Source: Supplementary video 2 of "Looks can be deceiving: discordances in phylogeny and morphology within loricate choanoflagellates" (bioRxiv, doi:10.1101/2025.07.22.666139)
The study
The authors characterize two cultured strains of loricate choanoflagellates, single-celled bacteria-eaters with a flagellum, a collar of microvilli and a lorica (a basket of silica strips around the cell). They compare lorica shape, gene sequences and way of dividing.

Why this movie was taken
To follow division in strain BEAP0360, a solitary, stalked form isolated from coastal water at Scripps, California, by time-lapse light microscopy. Two division modes are known in loricates: tectiform, where the mother assembles the daughter's lorica before the cells separate, and nudiform, where a daughter has a brief naked motile stage before building its own. Live culture, with no treatment or fluorescent marker stated; greyscale, single panel. The culture also contains mixed bacteria and the cyanobacterium Synechococcus. The strain's cell body is about 4.6 µm long. Frame interval, total duration and scale bar are not given for this movie; the authors' time lapses ran about 8 h each.

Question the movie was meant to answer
How does a cell of this strain divide, and what do the resulting cells do in relation to the lorica?

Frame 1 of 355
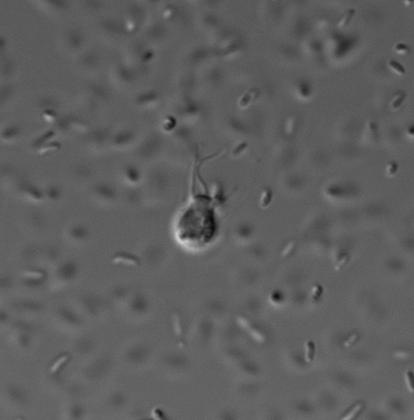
The subject is a single choanoflagellate, a bacteria-eater closely related to animals. In choanoflagellates generally, the beating flagellum draws water through a collar of actin-filled microvilli; bacteria caught on the collar are engulfed near its base and digested in food vacuoles. This strain also lives in a lorica, a basket of silica strips (costal strips) that, in loricates studied elsewhere, form in vesicles inside the cell and are exported to be assembled outside.

Here the cell appears to be a single, undivided interphase or pre-division cell. Its body is rounded and narrows to an apical neck, with no cleavage furrow and no second cell. The coarse, dark granules inside are probably food vacuoles and other inclusions, consistent with a well-fed cell among plentiful bacteria. Fine processes rise from the apical rim; they probably include the flagellum and collar edges, though lorica ribs could contribute. One or two bacterium-sized bodies sit beside the neck, perhaps prey. Neither a stalk nor a complete basket can be made out, since thin silica gives little contrast, so lorica state is unresolved.

The movie will test whether strips are stockpiled and a daughter leaves with a ready-made lorica (tectiform), or leaves naked and builds later (nudiform).

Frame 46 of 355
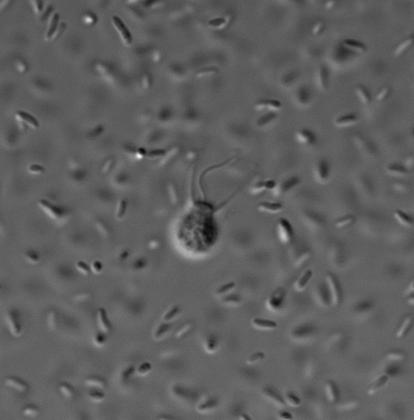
The cell is still feeding and has not begun to divide: it has one apex, no furrow and no clear gain in size. The apical processes now read more clearly as a long, curved flagellum between two straighter, diverging lines, most likely the collar seen edge-on. Outside the straight lines a fainter, curved outline stays put throughout the interval and encloses a space in front of the cell that bacteria seldom cross. It is probably the wall of the lorica's wide front chamber, with the collar and most of the flagellum inside it.

Bacteria repeatedly appear at the collar base, first on one side, then on both, then on the other, and the neck is clear again by this frame. This fits prey being drawn into the otherwise empty chamber and caught on the microvilli, but engulfment itself is not resolved. The internal granules keep rearranging, probably as food vacuoles circulate and are processed, with focus also contributing.

The cell holds its place and orientation despite having a flagellum, so it is probably anchored by its stalk or lorica, letting any beat pump water rather than propel it. Yet the flagellum shows the same sideways curve at nearly every moment, so continuous beating is not demonstrated. Bacteria have become denser throughout the field, through growth or gathering at this plane, so food is not scarce.

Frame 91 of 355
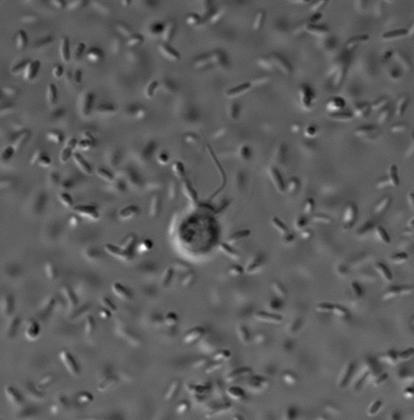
The cell is still a feeding, undivided cell: it keeps one apex and one flagellum, with no furrow and no sustained enlargement. Early in the interval the flagellum swings over to a new posture, from a curve leaning to one side to a kink with its tip turned back across the apex. From then on it is usually kinked but every few frames is nearly straight, returning to the kink afterwards. It therefore moves, though whether it beats slowly, pauses or is caught at similar phases cannot be told at this frame rate. It stays long, so there is no sign of the shortening that precedes division in some choanoflagellates.

Bacteria come and go on either side of the collar, and now two lie end to end along one edge while another sits at the base of the opposite edge. Their alignment with the straight diverging lines strengthens the reading of these as the collar, where water drawn between the microvilli would leave prey on the outer face. Uptake itself is still not resolved.

The cell contents shift from coarse granules to a paler centre with a darker rim, perhaps a vacuole or the nucleus coming into focus. No strip bundle can be identified, so the division mode remains open. Bacteria have multiplied or gathered further, outpacing any grazing by this cell.

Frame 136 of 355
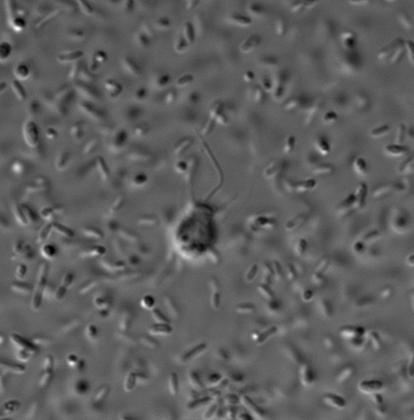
The cell still has not begun to divide: it keeps a single apex and shows no furrow, second flagellum or recognizable strip bundle. Its body looks more pear-shaped, tapering into a dark-rimmed neck, but its outline has fluctuated on the way here, so this is probably shape flexing or a change of tilt or focus rather than pre-division growth.

The flagellum goes on alternating between two recurring postures: kinked in most frames, and nearly straight in about one frame in five, each time springing back to the kink. Such reversible bending identifies it as a motile flagellum rather than a stiff lorica rib. The narrow range of postures may mean intermittent or small-amplitude beating, but a fast beat sampled this sparsely could look similar, so the strength of any feeding current is unknown. Some bacteria may also reach the collar by swimming.

A rod held against one collar edge early in the interval is gone soon afterwards, and a rounder body then lingers at the base of the flagellum before it too is lost. Release and uptake cannot be told apart, and by now the collar edges are largely free of prey.

Faint, thin projections appear around the rear of the cell in this frame; they could be fine cell extensions, lorica strips or adhering bacteria. The cell remains anchored, and its division mode stays open.

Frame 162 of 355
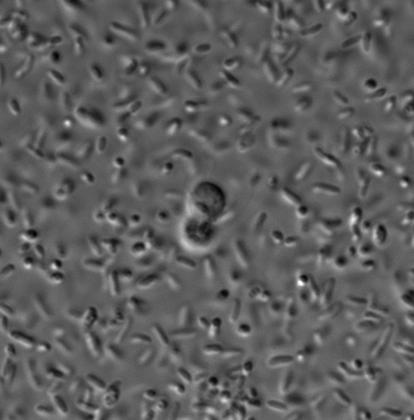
The cell is squeezing forward through a narrow waist, so that it now looks like an hourglass with two nearly equal lobes. In the last few frames the neck first bulged, then a small lobe formed in front of it and grew steadily while the rear lobe shrank. That is what transfer of one cell's contents through a constriction would produce; cleavage would instead split the body without moving volume from one lobe to the other. The waist lies at the former neck, probably where the lorica narrows, and the front lobe is entering the wide chamber that held the collar. Division at the waist cannot yet be ruled out.

The feeding apparatus was given up quickly. A bacterium clung to one collar edge for about ten frames and was gone before the change began. The flagellum kept its full length, kinked or briefly straight, until shortly before the bulge; it then looked straight and shorter for one frame and was lost from view in the next. This suggests rapid resorption, as before mitosis in some other choanoflagellates, though shedding or loss of focus could look the same.

The granules are still mostly in the rear lobe, as if clearer cytoplasm moved forward first. Pressure from cortical actomyosin may drive the movement, but nothing here reports it. No strip bundle is visible around the front lobe, though thin silica could be missed.

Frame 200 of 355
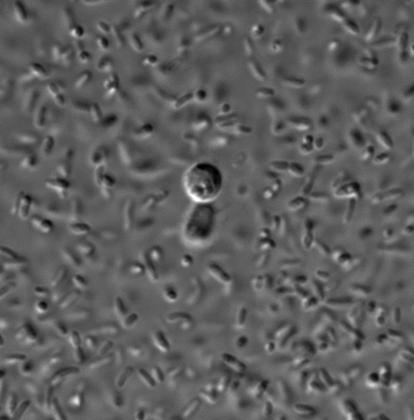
The cell has divided after moving forward within its lorica. The rear lobe drained completely into the front one, leaving a single round cell in front of an empty site. It stayed round for only a few frames, then a deep cleft appeared from one side between one frame and the next, and two bodies were distinct soon after.

The curved outline in front of the old site stays in place throughout, and bacteria keep crossing the space inside it much less than the surroundings, even with no flagellum visible to drive a current. It is therefore probably the maternal lorica, still standing, and the cell seems to have rounded up and cleaved in its wide front chamber rather than outside it. That would give a cell the room to become spherical that the narrow rear end may not.

One daughter then stretched into a tapered shape and slipped back to the mother's old position, where short projections soon showed at her shoulder, perhaps a collar beginning to regrow. The other rounded up in front of her, apparently still inside the chamber and touching her sister, with no visible flagellum or strip bundle. She is probably naked, which favours nudiform division, although an unlit bundle of thin strips could be missed. In the tectiform *Diaphanoeca grandis*, too, two cells share the parental lorica before one leaves (PMC6787020), so this arrangement alone does not decide the mode.

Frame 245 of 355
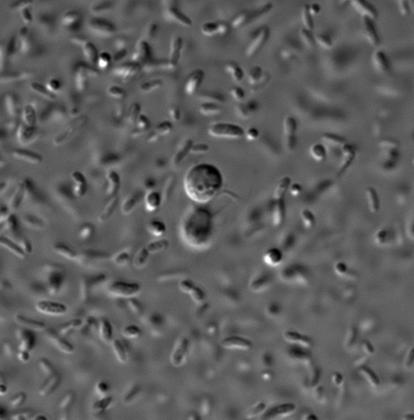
The rear daughter is probably rebuilding her feeding apparatus while her sister still sits in front of her. Two kinds of process now show beside the junction. A straight one rises from the rear daughter's shoulder, keeps the same place from frame to frame and matches the line of the mother's collar edge, so it is probably a regrown collar. The other, first visible about a third of the way through the interval, changes position constantly: it points outward, lies along the front daughter's flank or bends downward. This mobile line is best explained as a flagellum, grown by microtubule assembly from the basal body. In several frames it seems to come from the junction, as the rear daughter's flagellum would if her sister deflected it sideways; a flagellum of the front daughter cannot be excluded.

The front daughter has neither left nor gained visible strips. She remains round and granular within the faint, curved outline of the maternal lorica, and bacteria still pass through the free part of that chamber much less than outside. This still favours nudiform division, but the naked motile stage is untested. The rear daughter has become somewhat broader and less tapered, though she lies out of focus.

Bacterial density dips and then largely recovers, probably through swimming or drift; with no prey capture evident, grazing is an unlikely cause.

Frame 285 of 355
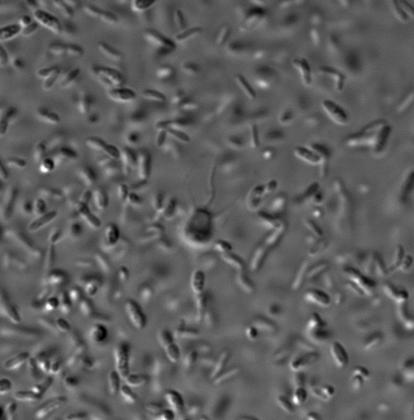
The front daughter has left the maternal lorica, probably by swimming off naked. She stayed round, granular and in contact with her sister for most of the interval, shifted slightly in one frame late on, and was gone in the next, more like active release than gradual drift. No strip bundle or basket was visible around her, while the curved lorica outline stayed behind with the rear daughter. This fits nudiform division. The swim itself was not caught, however, and thin strips could be missed; in *Diaphanoeca grandis*, which is tectiform, the departing daughter also lacks a basket but carries strips (PMC6787020).

The rear daughter keeps the mother's anchored place and has a gently curved flagellum, clear as soon as her sister has gone and shorter in projection than the mother's. It must have grown while the two were still paired. The mobile line beside the junction continued to change position and, just before the departure, curved out from the rear daughter's apex; it was therefore probably her flagellum, pushed aside by her sister, rather than one belonging to the departing cell. Short straight lines diverge at her neck, consistent with a re-formed collar, inside the fainter curved wall of the lorica. One sister thus appears to resume sessile life in the inherited lorica while the other disperses; renewed feeding is not yet shown.

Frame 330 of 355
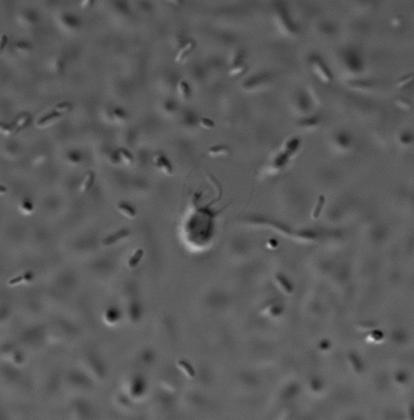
The remaining daughter has probably returned to sessile feeding. Her flagellum takes a different posture at nearly every moment, swept sideways, arched, straighter, then hooked over the apex, a wider range than the two postures that dominated in the mother. This suggests dynein-driven bending of a working flagellum, though the beat itself is too fast to follow here. Short lines diverge on either side of the neck, consistent with a rebuilt collar. Bacterium-sized bodies rest at its edge on one side early on, for more than ten frames, and on the other by now, as expected if prey is being caught; engulfment is not resolved.

With fewer bacteria around, the inherited lorica shows better: a faint, curved wall flares on both sides in front of the cell, outside the collar, and has kept the place and shape it had around the mother. The daughter therefore probably inherits the standing basket rather than building one.

Bacteria thinned across the whole field within about ten frames early in the interval and stayed sparse, too fast for one grazer. The decline ran through successive frames, so flow or mass dispersal is likelier than a break in recording. The cell kept its place throughout, supporting firm anchorage.

The sister has not returned and no second basket is visible, so nudiform division remains favoured, but her lorica-building is unobserved.

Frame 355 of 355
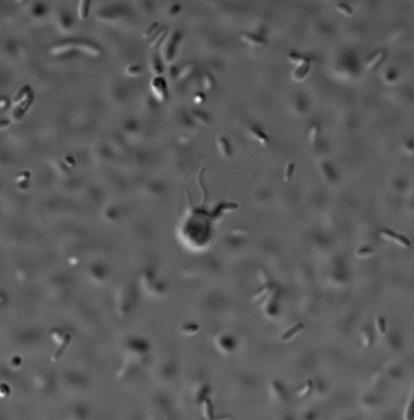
The remaining daughter is holding the mother's sessile, prey-collecting state, with no sign of a second division: one rounded, granular body, one apex, no furrow. Its flagellum keeps changing posture between arched, hooked and S-shaped, supporting active bending. Prey contact is now clearer. The bacterium at one collar edge disappears, then a body appears at the opposite edge, several cluster there, and finally a rod or end-to-end pair lies along it, touching the rim. Flow drawn by the flagellum probably holds them against the microvilli, but neither uptake nor a feeding current is directly resolved, and bacteria may also arrive by swimming.

The movie ends with one daughter in the mother's anchored place, inside a faint curved wall that is probably the maternal lorica, while the other has gone without a visible basket or strip bundle. This best fits nudiform division. Its weak points are that individual strips are not resolved, so a carried bundle could be missed, and that the swimming and lorica-building of the departed sister were not seen. Tectiform division is therefore unlikely rather than excluded.

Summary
The choanoflagellate feeds while anchored, with its collar inside a faint, flaring outline that is probably the front chamber of its lorica; bacteria seldom cross this space. From frame 1 to about 157 it stayed undivided, with bacteria repeatedly at the collar (frame 91) and a flagellum that held one curve at first and later alternated between a kink and a nearly straight shape. At 158 the flagellum looked shorter and by 159 it was gone, suggesting resorption. From 158 the cell squeezed forward through a narrow waist, making the hourglass at 162, and by 166 it was one round cell in the front chamber. It cleaved at about 173, presumably by an actomyosin ring. One daughter moved back into the mother's place by about 186; the other stayed round in front of her (frame 200), apparently still within the maternal lorica. From about 216 a mobile line showed at the junction, probably the rear daughter's flagellum deflected by her sister. The front daughter vanished between 279 and 280, probably by swimming. The rear daughter then showed a flagellum, a collar and the inherited lorica wall, and held bacteria at her collar at 355, although engulfment was never resolved. Real times are unknown.

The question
The movie answers partly. The cell leaves its rear position, rounds up and divides, apparently in the front chamber of its own lorica (158 to 176). One daughter reoccupies the mother's site in the same lorica and resumes a feeding posture (281 to 355). The other rests against her sister with no visible strip bundle or basket and is gone by 280. This best fits nudiform division. The evidence is indirect: the lorica's outline can be followed, but single strips cannot, and neither the departing daughter's swimming nor her lorica-building was seen. In the tectiform *Diaphanoeca grandis* two cells also share the parental lorica before one leaves without a basket but carrying strips (PMC6787020). Tectiform division is therefore unlikely but not excluded.

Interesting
1. The cell squeezes through a waist and rounds up in the front chamber before cleaving. The narrow rear of a rigid basket may leave too little room for mitotic rounding, or the move may place one daughter near the opening. The movement is clear; that it stays inside the lorica is moderately certain, from an outline that persists and keeps bacteria out. Imaging a silica dye such as PDMPO with a membrane label, then inhibiting actomyosin, would test this.

2. The front daughter stays in contact for about 100 frames after cleavage, then leaves within about two. She may need to regrow a flagellum before release, or a cytoplasmic bridge may persist. The delay is clear and its cause uncertain, as no flagellum could be assigned to her securely. Labelling tubulin and membrane, and blocking flagellar regrowth, would separate these.

3. The mother's flagellum showed few recurring postures before division, while the daughter's varied widely afterwards. Beating could be reduced before division, or could depend on flagellar length or on bacterial density, which fell between about 285 and 294. Confidence is low with sparse sampling. High-speed imaging with tracer beads at controlled bacterial densities would test it.

